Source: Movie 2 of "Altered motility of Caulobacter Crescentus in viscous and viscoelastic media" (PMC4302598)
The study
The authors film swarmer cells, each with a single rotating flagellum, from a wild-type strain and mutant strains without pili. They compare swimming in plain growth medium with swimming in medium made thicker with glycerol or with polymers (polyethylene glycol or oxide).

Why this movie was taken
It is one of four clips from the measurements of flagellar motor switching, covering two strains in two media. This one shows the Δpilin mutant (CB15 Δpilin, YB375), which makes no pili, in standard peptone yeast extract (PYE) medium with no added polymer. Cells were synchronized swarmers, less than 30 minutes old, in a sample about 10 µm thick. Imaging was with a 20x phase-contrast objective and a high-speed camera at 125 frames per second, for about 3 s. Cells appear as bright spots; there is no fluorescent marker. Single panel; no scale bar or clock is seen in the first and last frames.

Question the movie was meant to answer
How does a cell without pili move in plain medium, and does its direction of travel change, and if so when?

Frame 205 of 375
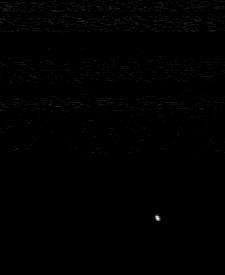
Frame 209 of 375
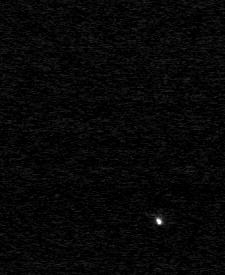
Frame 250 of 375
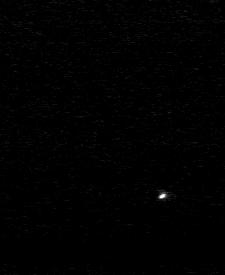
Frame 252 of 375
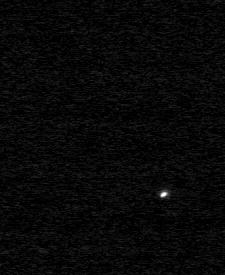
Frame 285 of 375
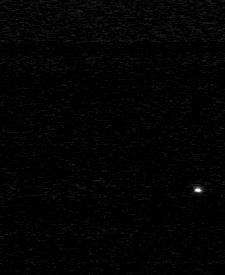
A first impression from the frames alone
The curved run is a bounded episode: it starts after the reversal and ends well before the next switch. Seen: after reversing, the cell first retraces a nearly straight path for about 0.07 s, then turns one way by about 120° over roughly 0.4 s (frames 229-277), then swims nearly straight until the switch at frame 297. Curving therefore does not simply accompany one motor sense, since both ends of this run are much straighter. Inference: something was engaged and then lost within the run, such as a close approach to the glass. Pulled swimming is a candidate for drawing the cell to a surface. A temporary bend of the hook or filament is another possibility.

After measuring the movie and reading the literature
Curving during one backward run stops before switching
In one backward run of one Caulobacter cell, the path turned through about 120 degrees in a third of a second and then ran straight for about a fifth of a second before the next switch; a brief close pass along the glass is a likely but untested cause.

No test of cause is possible here: none of these movies gives cell height, a deep chamber or a visible filament. What follows is one backward run of one cell.

The cell is a Caulobacter swarmer without pili in plain medium. It swims a long, nearly straight path, reverses at about frame 220 by ~175 degrees, and at frames 297-303 backs up briefly and leaves at a net turn of ~85 degrees. In this species a reversal starts pulled, backward swimming and a flick ends it, so frames 221-297 are one backward run.

The first reader described it well. Heading stays near 250 degrees for about nine frames, turns one way by about 120 degrees, then stays within 10-19 degrees for the last 20. A fit allowing for swimming wobble puts the arc at frames 229-272, about 350 degrees per second, and rejects constant curvature (chi2 125 versus 21). The end of the arc carries almost all of that. The straight start adds about 6 and is shorter than the wobble, so it is marginal.

Other cells limit the claim. In wild-type in the same medium, three arcs fall in two runs judged forward, and its backward run is straight. So the arc appears in 1 of 2 backward runs in plain medium. In the polymer movie of this strain, 0 of 4 usable runs after a reversal repeat it, though those cells are slow. This supports the reader's point that curving does not simply accompany one motor sense.

The arcs have opposite hands: clockwise on screen in the backward run (1 of 1), counter-clockwise in the wild-type forward runs (3 of 3). That pairing is reported for Caulobacter rosettes near a bottom surface, and the chamber is only about 10 um thick. I therefore prefer a brief close pass along the glass, at about 55%. Against it: speed was not lower in the arc (58 versus 48 um/s after), brightness showed no clear change, and this cell's own forward runs drift slightly clockwise. A temporary hook or filament bend remains open. Nothing shows that pulling drew the cell to the surface.

The paper plots this track in Figure 6 but in what I read discusses only switch positions and intervals. The nearest paper opened segments P. aeruginosa tracks near glass into linear and curved sections; stronger curving of backward segments near surfaces is stated for V. cholerae. What is left is the timing of one arc within one run, so I score it low.

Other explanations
1) Temporary hook or filament bend, or off-axis pulling: about 20%. For: confined to one run, and absent from most other backward runs. Against: wild-type arcs occur in forward runs with the opposite hand, as wall steering predicts; filament not visible, so untested. 2) Rotational diffusion or wobble alone: about 12%. For: short forward windows reach high rates, and the apparent straight start may be wobble. Against: 121 deg of sustained one-way turning, with no comparable 49-frame excursion in this cell's forward runs (max 137 deg/s). 3) Projection of a tilted 3D arc: about 8%. Against: a ~20 um circle in a ~10 um gap can tilt only modestly, too little to bring apparent curvature near zero. 4) Constant curvature throughout: rejected (chi2 125 versus 27). 5) Tracking or compression artefact: about 2%; seen by eye and by two trackers. Remainder: other causes.

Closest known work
Nearest opened: PMC5155295 (passages), singly flagellated P. aeruginosa near glass, tracks segmented into linear, CW and CCW curved sections and pauses, with and without pili. Same: bounded curved episodes near glass. Differs: species, and not keyed to time since reversal. PMC7568532 (opened): Caulobacter; same reverse and flick rule; near-surface circulation clockwise for a CCW motor, counter-clockwise for CW, measured on rosettes rather than single cells. PMC8478464 (opened): V. cholerae; backward segments typically curve more near surfaces than forward ones, citing Kudo 2005 and Morse 2016. PMC7834020 (opened): H. pylori circles in opposite hands as pusher and puller near glass. Not readable: PMC4939472, PMC1367047. From memory only: Li, Tam and Tang 2008, Caulobacter near glass, where Brownian changes in height and tilt alter path curvature. What is left as new: only the timing of one arc's end within one Caulobacter backward run.

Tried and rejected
Constant curvature over the run: rejected. Brightness and area as height proxy: uninformative, saturated. Slower swimming in the arc as a sign of wall drag: not seen. Curving exclusive to backward runs: rejected by the wild-type cell. Delayed start as a secure feature: downgraded to marginal. Repeat in delta-pilin PEG: re-tracked at a lower threshold after the first tracker kept one short track; 0 of 4 runs. A first version of that script returned no output.

